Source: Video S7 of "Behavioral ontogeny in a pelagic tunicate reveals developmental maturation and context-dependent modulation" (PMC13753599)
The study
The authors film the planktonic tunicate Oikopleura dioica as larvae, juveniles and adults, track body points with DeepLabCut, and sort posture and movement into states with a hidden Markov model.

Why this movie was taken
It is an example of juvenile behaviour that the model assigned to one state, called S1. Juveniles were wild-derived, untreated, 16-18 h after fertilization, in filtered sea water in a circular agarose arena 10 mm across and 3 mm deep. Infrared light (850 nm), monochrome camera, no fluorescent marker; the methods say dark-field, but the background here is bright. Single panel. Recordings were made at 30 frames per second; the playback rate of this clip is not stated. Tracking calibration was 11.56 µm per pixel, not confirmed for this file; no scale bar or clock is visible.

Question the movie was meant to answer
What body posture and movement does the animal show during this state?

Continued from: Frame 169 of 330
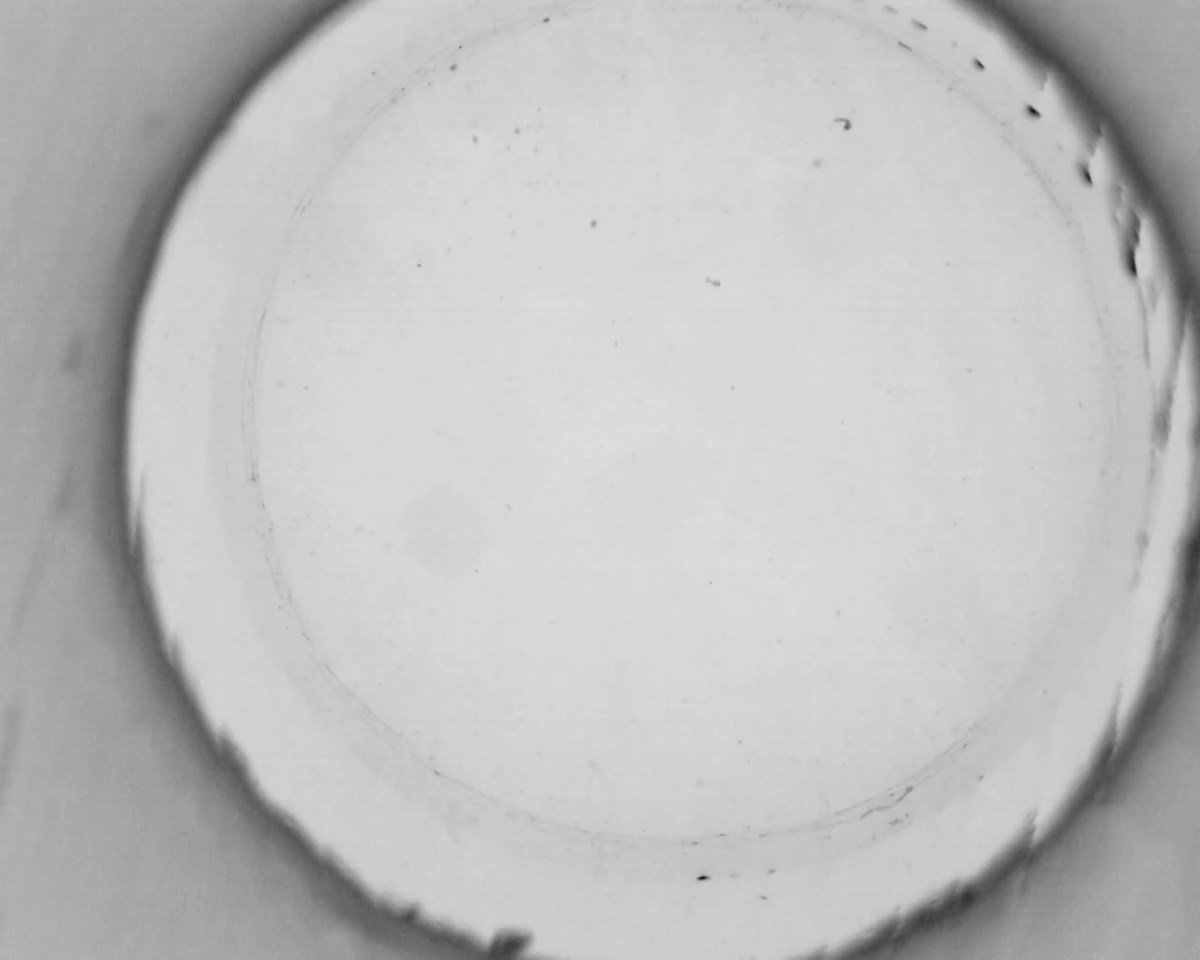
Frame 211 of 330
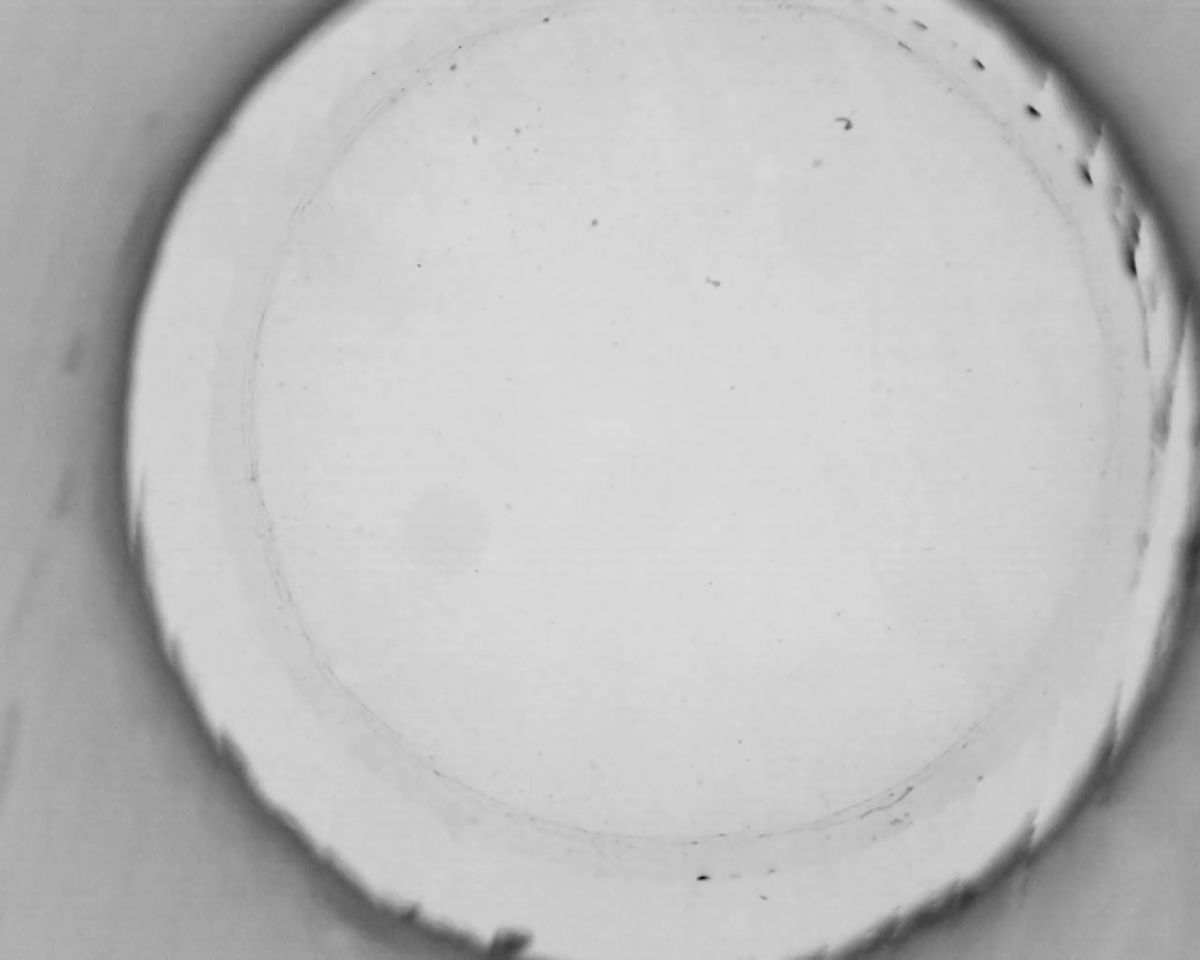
The juvenile flexes its tail a second time and again stays in place. After several more quiet frames the tail starts to fold at frame 176 and reaches its tightest curl at frame 178, about 0.1 s if playback matches recording. The tip comes from about 0.17 mm to 0.09 mm from the trunk. It begins to reopen within two frames and regains the open hook by about frame 189, then holds it to the end of the interval.

The fold goes to the same side as the first, with no swing to the other, so it again looks like one burst of motor drive to one muscle band rather than an alternating swimming rhythm. It is shallower and briefer than the first, which closed to a ring. The two starts lie about 5.4 s apart, so the flexions are sparse. The trunk rocks as the tail folds, yet the animal is not carried away. Spontaneous firing in the caudal motor circuit or a response to an unseen stimulus could each trigger it; no stimulus is visible.

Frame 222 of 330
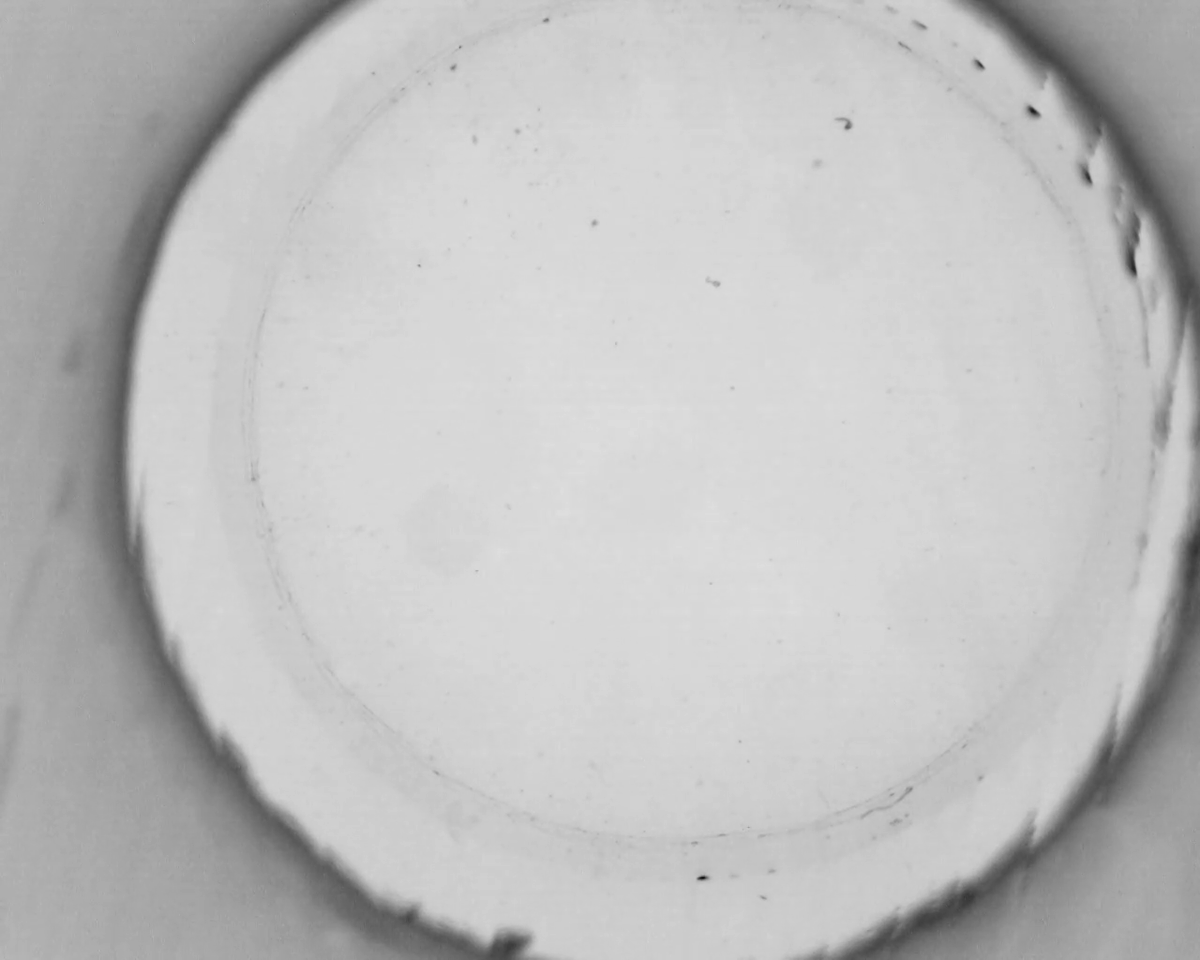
The juvenile is at rest after its second flexion, holding its place and its open hook over these 11 frames, about 0.37 s if playback matches recording. No stroke appears in any frame, so the flexion has not led into swimming, just as the first did not. A pause in caudal motor drive is the simplest reading, though steady muscle tone would look the same.

A thin dark streak with a denser end lies along the inner rim of the floor, opposite the animal, and is roughly 0.6 mm long. Its outline recalls a trunk with an extended tail, but it has not moved at all, even when the hooked animal flexed. A fibre, a crease in the agarose or a dead animal is likelier than an active juvenile.

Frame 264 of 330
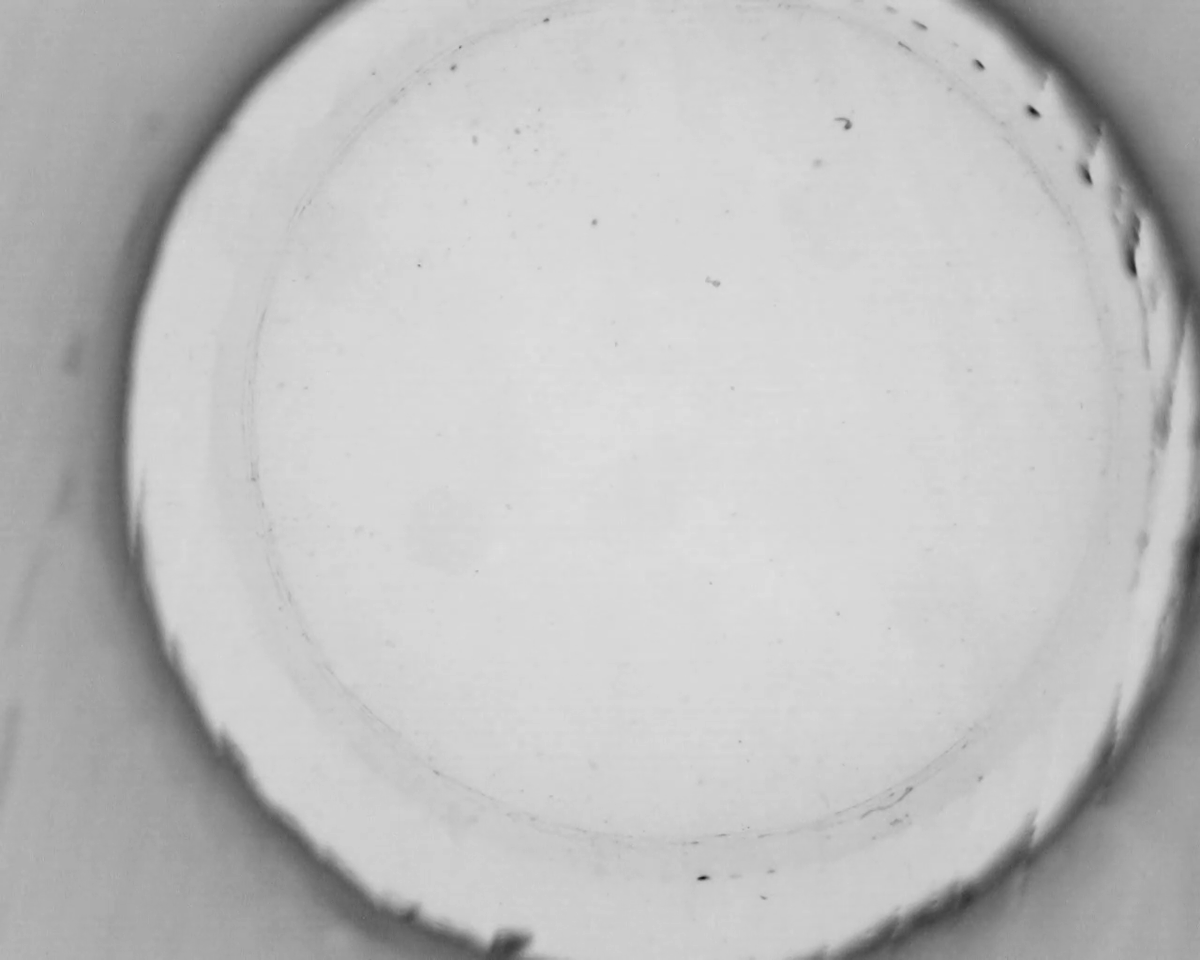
The juvenile remains at rest, with trunk in place and tail in the open hook, over these 42 frames, about 1.4 s if playback matches recording. No frame shows a flexion or an alternating stroke. The tail's curve and the distance from its tip to the trunk stay the same within measurement noise.

Houses are inflated by tail beating, and beating then drives water through them (PMC10688231). The isolated folds seen so far are too few and too far apart to do either job, and no house is visible around the animal. This part of S1 is therefore best described as postural rest with low rhythmic drive from the caudal motor neurons. Whether the hook is held by muscle tone or by the notochord's own stiffness is not reported by the movie.

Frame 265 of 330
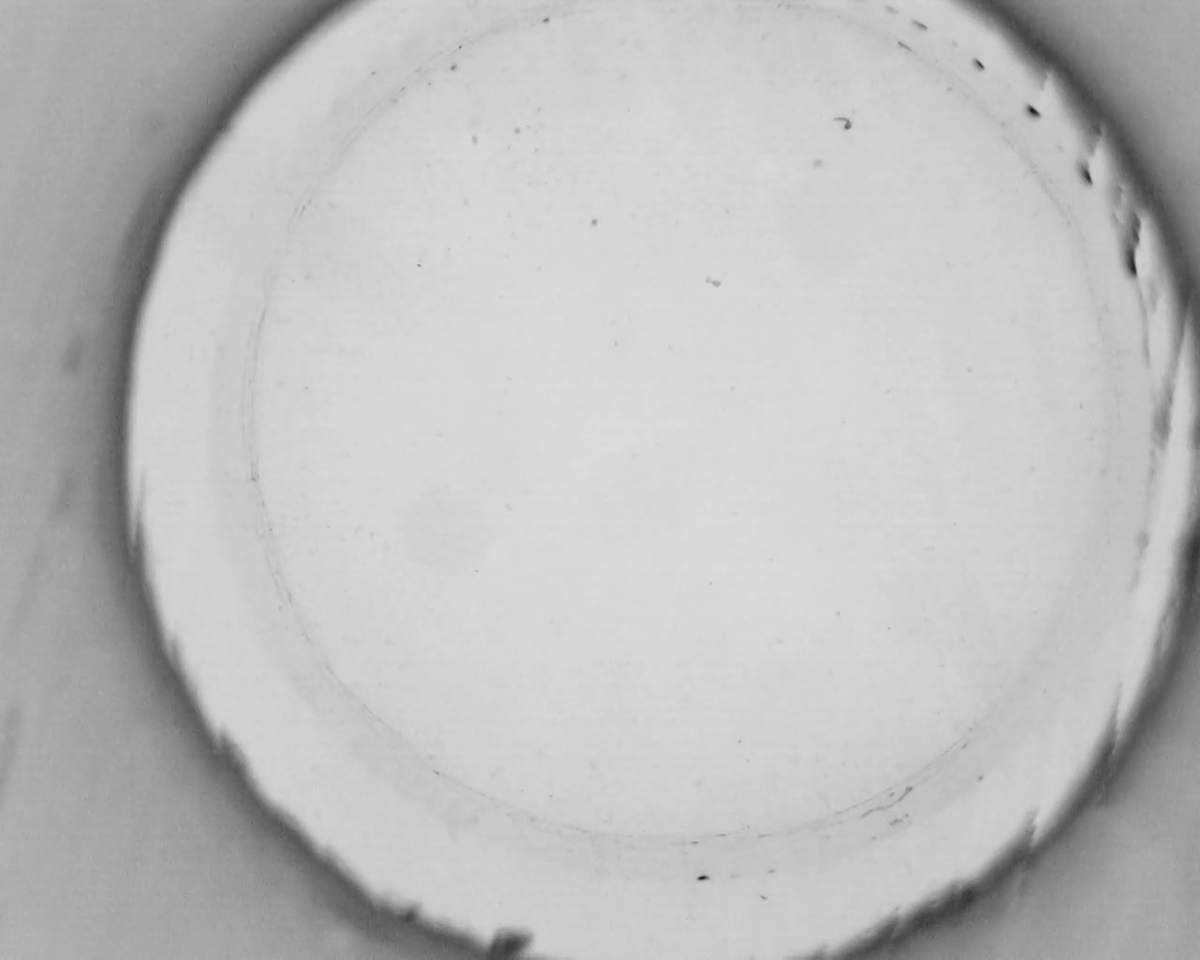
The juvenile shows no visible motor output over this single step, about 0.03 s if playback matches recording. Trunk and tail are unchanged while the background is redrawn all at once, probably by video compression.

The redrawn picture at frame 168 gives a useful comparison. Over the 97 frames since then, about 3.2 s, the animal has folded its tail and reopened it, yet it lies in almost the same place with almost the same hook. The flexion was thus fully reversible and produced no lasting displacement beyond about 0.01 mm. A tail that returns so closely to one curve suggests a preferred resting shape, set by the notochord and tail sheath or by steady muscle tone.

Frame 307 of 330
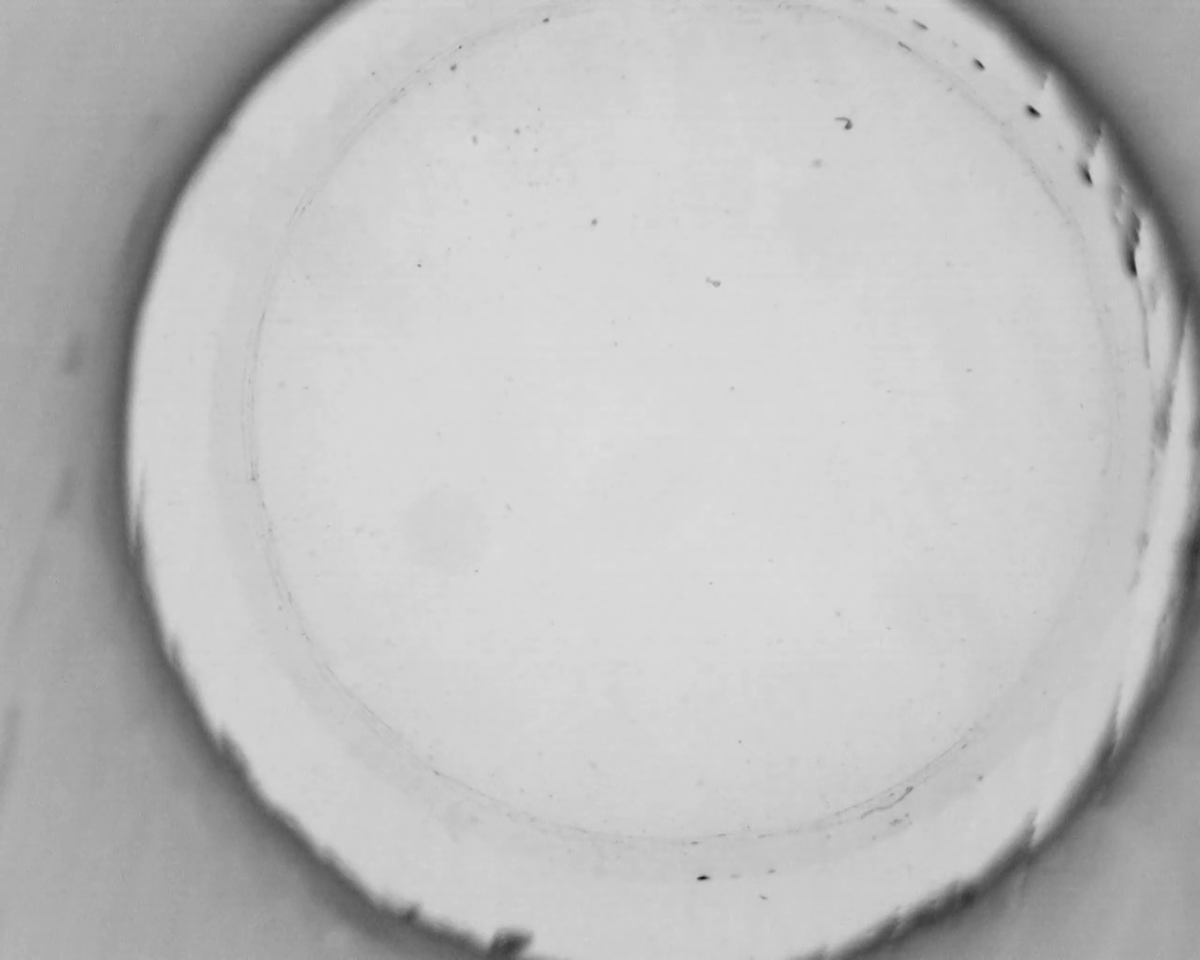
The juvenile flexes its tail a third time and again does not swim away. It rests for most of the first 20 frames. At frame 285 the trunk shifts, and the tail then curls toward it, reaching its tightest fold at about frames 288-289, some 0.15 s after the start if playback matches recording. The tail tip comes from about 0.17 mm to 0.11 mm from the trunk. The tail opens most of the way by frame 292 and settles into the open hook by about frame 304.

This fold is the shallowest of the three and takes the same side, without a return stroke. It starts about 3.6 s after the second, so the intervals are irregular, and three events cannot establish a rhythm. The small speck beside the animal, about 0.5 mm from it, is not stirred, so little water moves at that point or the speck is stuck to the floor. Brief one-sided motor bursts separated by rest fit the record better than swimming or house pumping.

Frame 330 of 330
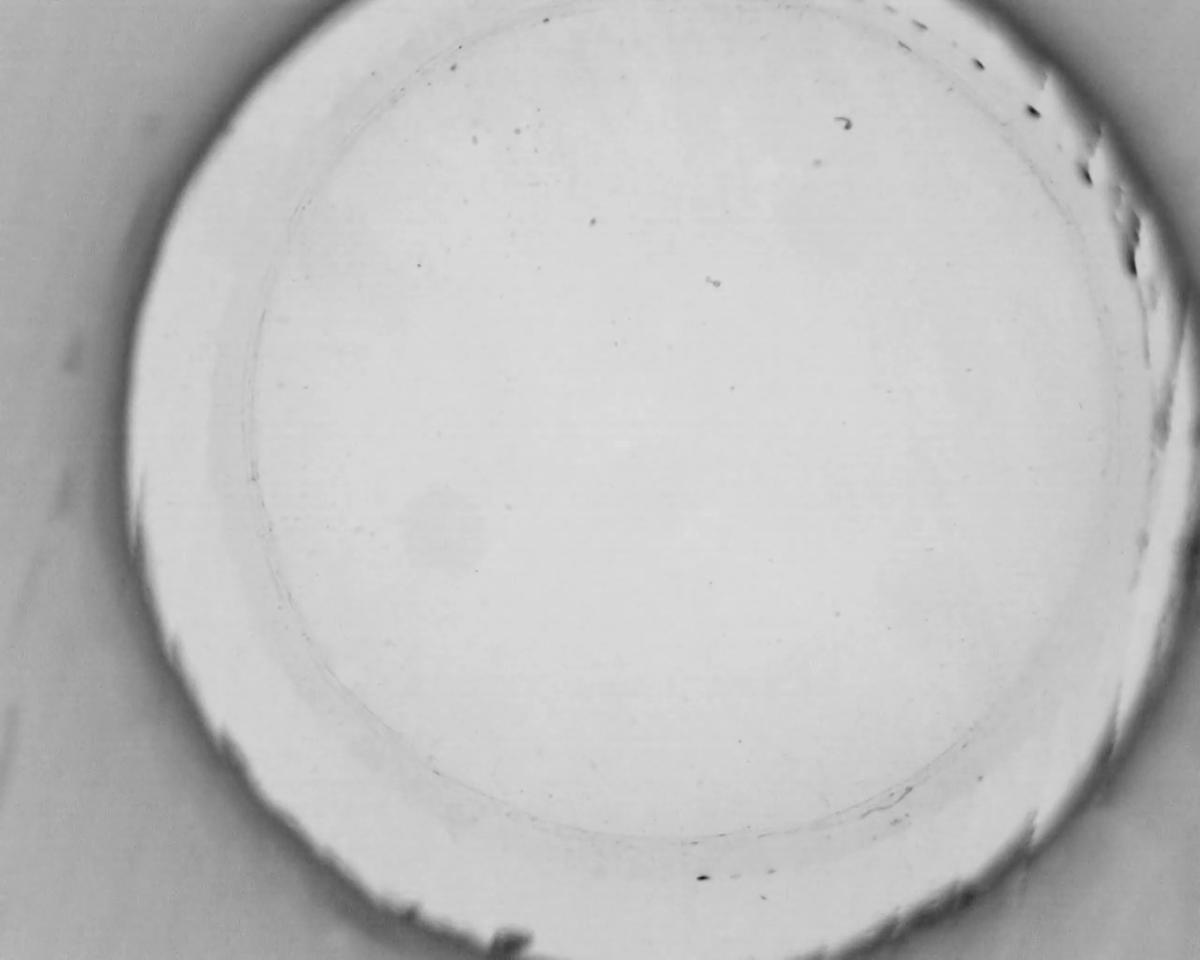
The juvenile ends the movie at rest in the posture in which it began, with its tail in an open hook and no visible swimming over these 23 frames, about 0.8 s if playback matches recording. No flexion occurs in this last stretch.

Across about 11 s the animal has therefore spent most of its time holding the hook and has folded its tail three times, always to the same side, each fold smaller than the last. Its body has moved less than about 0.02 mm overall. Brief bursts of drive to one tail muscle band, against a notochord that restores the curve, would explain the folds, while rhythmic alternation for swimming is absent. S1 here is a low-activity state with a bent tail and occasional flexions, although one animal cannot show how general this is.

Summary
A juvenile *Oikopleura dioica* moves with its tail, where alternating contraction of two muscle bands makes swimming or pumping strokes (PMC10688231), while steady tone or passive stiffness can hold a bend. The hooked body is the animal: its thick end is the trunk and its thin process the tail, roughly 0.25-0.3 mm in all as seen from above. It rests with the tail in an open hook and folds the tail strongly three times, starting at frames 13, 176 and 285. Each fold forms in about 0.07-0.15 s if playback matches recording, goes to the same side and reopens more slowly. The first closes to a ring at frames 20-21; the later two are shallower. The tail never swings to the other side, and the trunk only rocks, ending within about 0.02 mm of its start. Brief one-sided muscle contraction with elastic recoil would explain the folds, but muscle and nerve activity are not reported. Between folds no stroke is visible, so rhythmic motor drive is probably low. The two-lobed particle and the streak on the rim do not change and are probably not active animals.

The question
The movie shows both posture and movement for this example of S1. The posture is a stationary trunk with the tail held in an open hook, bent through roughly a right angle near its base (frames 1, 80, 129, 222, 330). The movement is three isolated tail flexions and returns (frames 13-27, 176-189 and 285-304), separated by about 5.4 and 3.6 s, without swimming. S1 here is thus a low-activity state with occasional one-sided flexions, not complete immobility. The movie does not show whether the hook is held by muscle tone or passive stiffness, whether the animal lies on the floor or is stuck, or what triggers the flexions. Fine tail detail is lost at this resolution, and the view from above hides bending in depth. The assignment to S1 and the life stage rest on file order.

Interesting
1. The three folds become shallower: the tail tip comes within about 0.07, 0.09 and 0.11 mm of the trunk. This could be fatigue, habituation to a stimulus, a change of tilt or chance. Confidence is low with three events. Longer recordings of many juveniles, with a side view and calcium imaging of the tail muscle, would test it.

2. A strong tail fold barely displaces the animal. It may be resting on or stuck to the agarose, or a fold and return at this small size may largely cancel, because water viscosity dominates. Confidence is moderate that net displacement is small and low for the cause. Lifting the animal off the floor with a gentle flow and filming it from the side would separate these.

3. A small speck in the arena, far from the animal, drifts about 40 µm during the movie, while the speck beside the animal stays put through all three flexions. Slow water movement is likelier than swimming, and the fixed specks are probably settled. Confidence is moderate for the drift and low for its cause. An animal-free arena recorded the same way would test it.

4. The streak on the rim, about 0.6 mm long with a denser end, has the outline of a tadpole but does not move at all. A fibre, a crease or a dead animal could look the same. Confidence is very low; higher magnification and a touch stimulus would decide.

